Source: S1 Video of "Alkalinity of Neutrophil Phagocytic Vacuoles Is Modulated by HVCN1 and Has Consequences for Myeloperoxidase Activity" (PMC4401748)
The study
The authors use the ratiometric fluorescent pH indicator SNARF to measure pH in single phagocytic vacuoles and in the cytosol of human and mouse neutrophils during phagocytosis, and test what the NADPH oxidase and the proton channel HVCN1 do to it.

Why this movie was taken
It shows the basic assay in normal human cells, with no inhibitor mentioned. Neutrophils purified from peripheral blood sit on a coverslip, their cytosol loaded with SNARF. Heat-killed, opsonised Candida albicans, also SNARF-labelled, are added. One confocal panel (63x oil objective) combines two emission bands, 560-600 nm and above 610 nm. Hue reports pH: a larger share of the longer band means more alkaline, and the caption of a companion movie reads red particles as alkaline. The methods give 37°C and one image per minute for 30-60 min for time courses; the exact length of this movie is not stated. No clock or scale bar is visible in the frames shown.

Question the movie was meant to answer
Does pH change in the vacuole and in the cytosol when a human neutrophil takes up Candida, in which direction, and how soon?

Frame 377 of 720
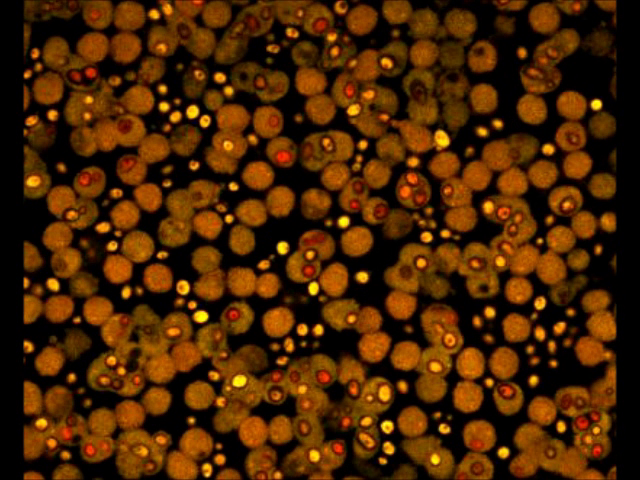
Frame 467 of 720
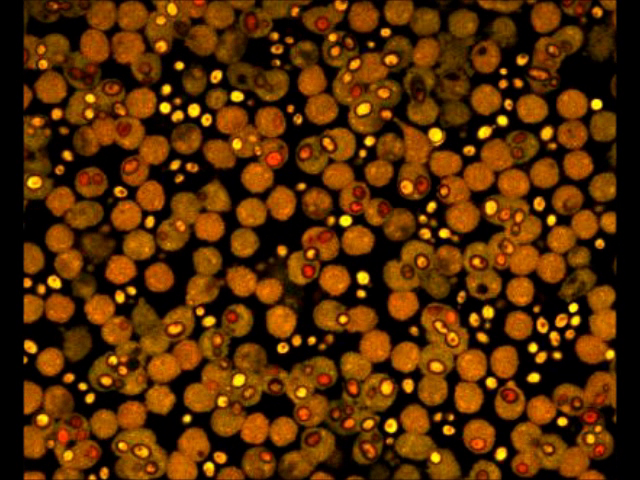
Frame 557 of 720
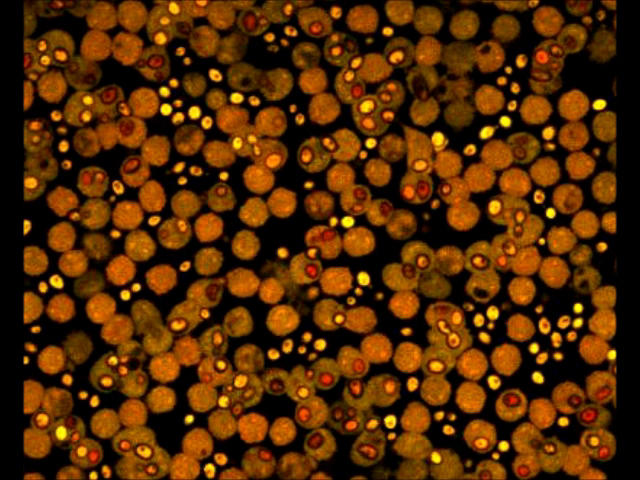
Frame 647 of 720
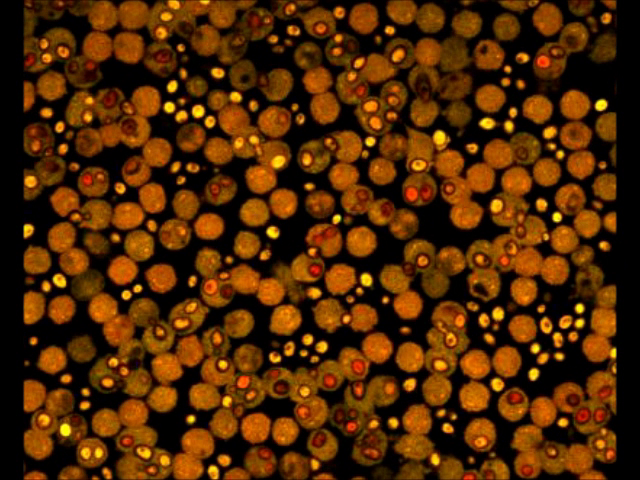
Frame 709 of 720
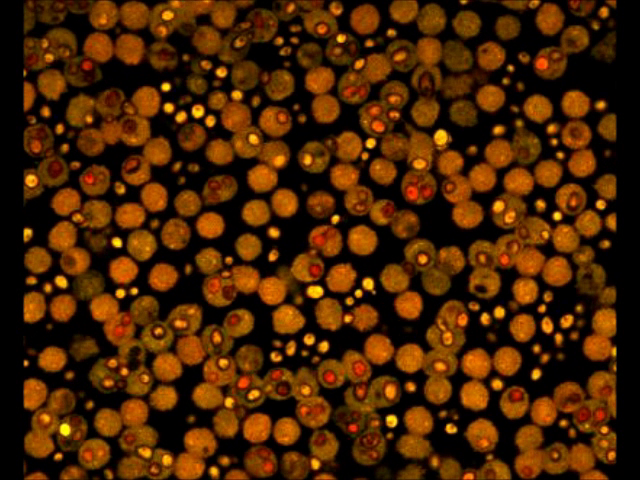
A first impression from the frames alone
Two yeast in one neutrophil turn alkaline almost together, late in the movie. Seen: both yeast are near the free-yeast ratio through about 653 and both are clearly long-band by 671-690. One had been shifted earlier and lost it. Elsewhere, yeast in one cell differ strongly. Inference: a cell-wide trigger such as calcium, priming or restored NADPH could restart several vacuoles, or the two yeast may share a single merged vacuole that seals as a unit.

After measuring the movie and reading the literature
Two yeast in one neutrophil re-alkalinise together
In one human neutrophil (1 of 7 usable two-yeast events in this movie), a yeast that had turned alkaline went back to neutral, and then it and its neighbour both shifted towards alkaline within about two images while the cell's cytosol shifted towards acid; the cause is untested and other two-yeast cells do not generally behave this way.

What speaks against a general claim comes first. Across 41 late same-cell pairs, step correlation averages 0.070, the same as distant pairs, and only 1 of 7 usable pair events was concerted. Reporters, membrane markers and stacks, which the mechanism needs, do not exist for this movie. So this report concerns one cell.

When a neutrophil swallows a yeast, its NADPH oxidase pumps electrons into the vacuole, which turns alkaline while the cytosol becomes slightly acid. The source paper follows this in cells holding one particle. Here two yeast sit in one cell late in S1 Video.

The movie is 44 images, each held for about 15 frames. The right yeast was strongly long-band from frame 481 to 587, drifted back to the free-yeast ratio, and stayed there at 617-647 beside its neighbour. Between 647 and 677 both fell: left G/R 0.77 to 0.34, right 0.83 to 0.46. The left leads by about one image; the right regains only part of its earlier shift. Because red is clipped, I compared each with free yeast of equal brightness: the left lies below all, the right in the lowest 2%. Free yeast stayed steady.

The cytosol of this cell also moved towards acid, by 0.074, against a spread of 0.020 around other yeast and at most 0.020 in yeast-free regions. Blur from the yeast would have the opposite sign. The rise is nearer 0.06 against the cell's own earlier, fluctuating values, and I chose the test after seeing the event.

Alkaline vacuoles with an acidifying cytosol is the burst's signature in the paper, so I favour a renewed burst in this cell, at about 50%. That is inference. The trigger is untested. A connected vacuole is possible: the left yeast dipped as the right recovered and the ratios converged, as mixing would give, yet cytosol-like signal lies between them and final ratios differ. Reopening and resealing fits the return to neutral; PMC12444860 shows it for bacteria, and S4 shows return to neutral with release. Coincidence remains possible: this pair exceeds all 6,669 distant pairs, but it was picked for being striking.

The other movies gave no repeat and are weak tests. The paper analysed only single-particle cells, and Fig 3E shows no clear loss and regain. I rate this a real, single event of a partly known kind, useful mainly to motivate a fluid-phase dye and calcium experiment.

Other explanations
1. One shared or connected vacuole (about 20%, counted within the 50% above). For: at 601 the left dips to 0.60 as the right rises to 0.42; both then converge (0.69/0.67, 0.83/0.86, 0.77/0.83) and fall together. Against: cytosol-like signal between them in this plane (R about 130, G about 50-60 at 647-677), and the left stays lower by 0.11-0.16 from 661. Not resolved.
2. A vacuole reopens to the medium and reseals (about 25%). For: the right yeast returns to the free-yeast ratio; PMC12444860 shows reopening and resealing; S4 captions return to neutral before release. Against: no opening is visible, and it does not alone explain joint movement or the cytosol.
3. Coincidence of independent vacuoles (about 20%). For: no average within-cell synchrony and 6 of 7 usable events not concerted; the case was selected. Against: its covariance 0.127 exceeds all 6,669 distant pairs (maximum 0.115), and the cytosol moves.
4. Optical or identity error (about 5%). Against: stable free yeast, matched brightness, continuous positions. A third yeast may be present (two red to 451, one newly engulfed at 467), so identity before 541 is uncertain.

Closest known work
Nearest: PMC12444860 (opened, passages and results). Zebrafish neutrophil phagosomes pulse with PI3K activity; some reopen and reseal, with pH indicator changes on opening and re-capture; in human neutrophils about 20% of S. aureus phagosomes take up an external dye. Same: a phagosome can lose and regain its state. Left as new, for one cell: two yeast shifting together with a cytosolic shift, which I did not find in the parts read.
PMC4401748 (source, opened): same assay, single-particle cells.
PMC5564471 (opened in part): SNARF protocol; inter-vacuolar variation; measure phagosomes with one Candida; a released particle regains its colour.
PMC6405516 (keyword passages only) and PMC10952784 (keyword passages only): nothing on paired re-alkalinisation in the matched text.

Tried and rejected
Focus, bleaching, display scaling: free-yeast median steady and matched-brightness comparison keeps the effect. Clipping: unclipped pixels agree. General within-cell synchrony: tested and not found. Automatic pairs are joined by lack of a dark gap, so some may span two touching cells, which would weaken that negative. Sensitivity: in S2 one close pair moves together at the DPI-associated loss, but its tracks are 9 px apart and may not be separate yeast, so it is a weak positive control. High correlations in S2 as coupling: rejected, field-wide focus dips. Merged lumen by line profile: unresolved. Colour to pH: not attempted, display clipped and uncalibrated.

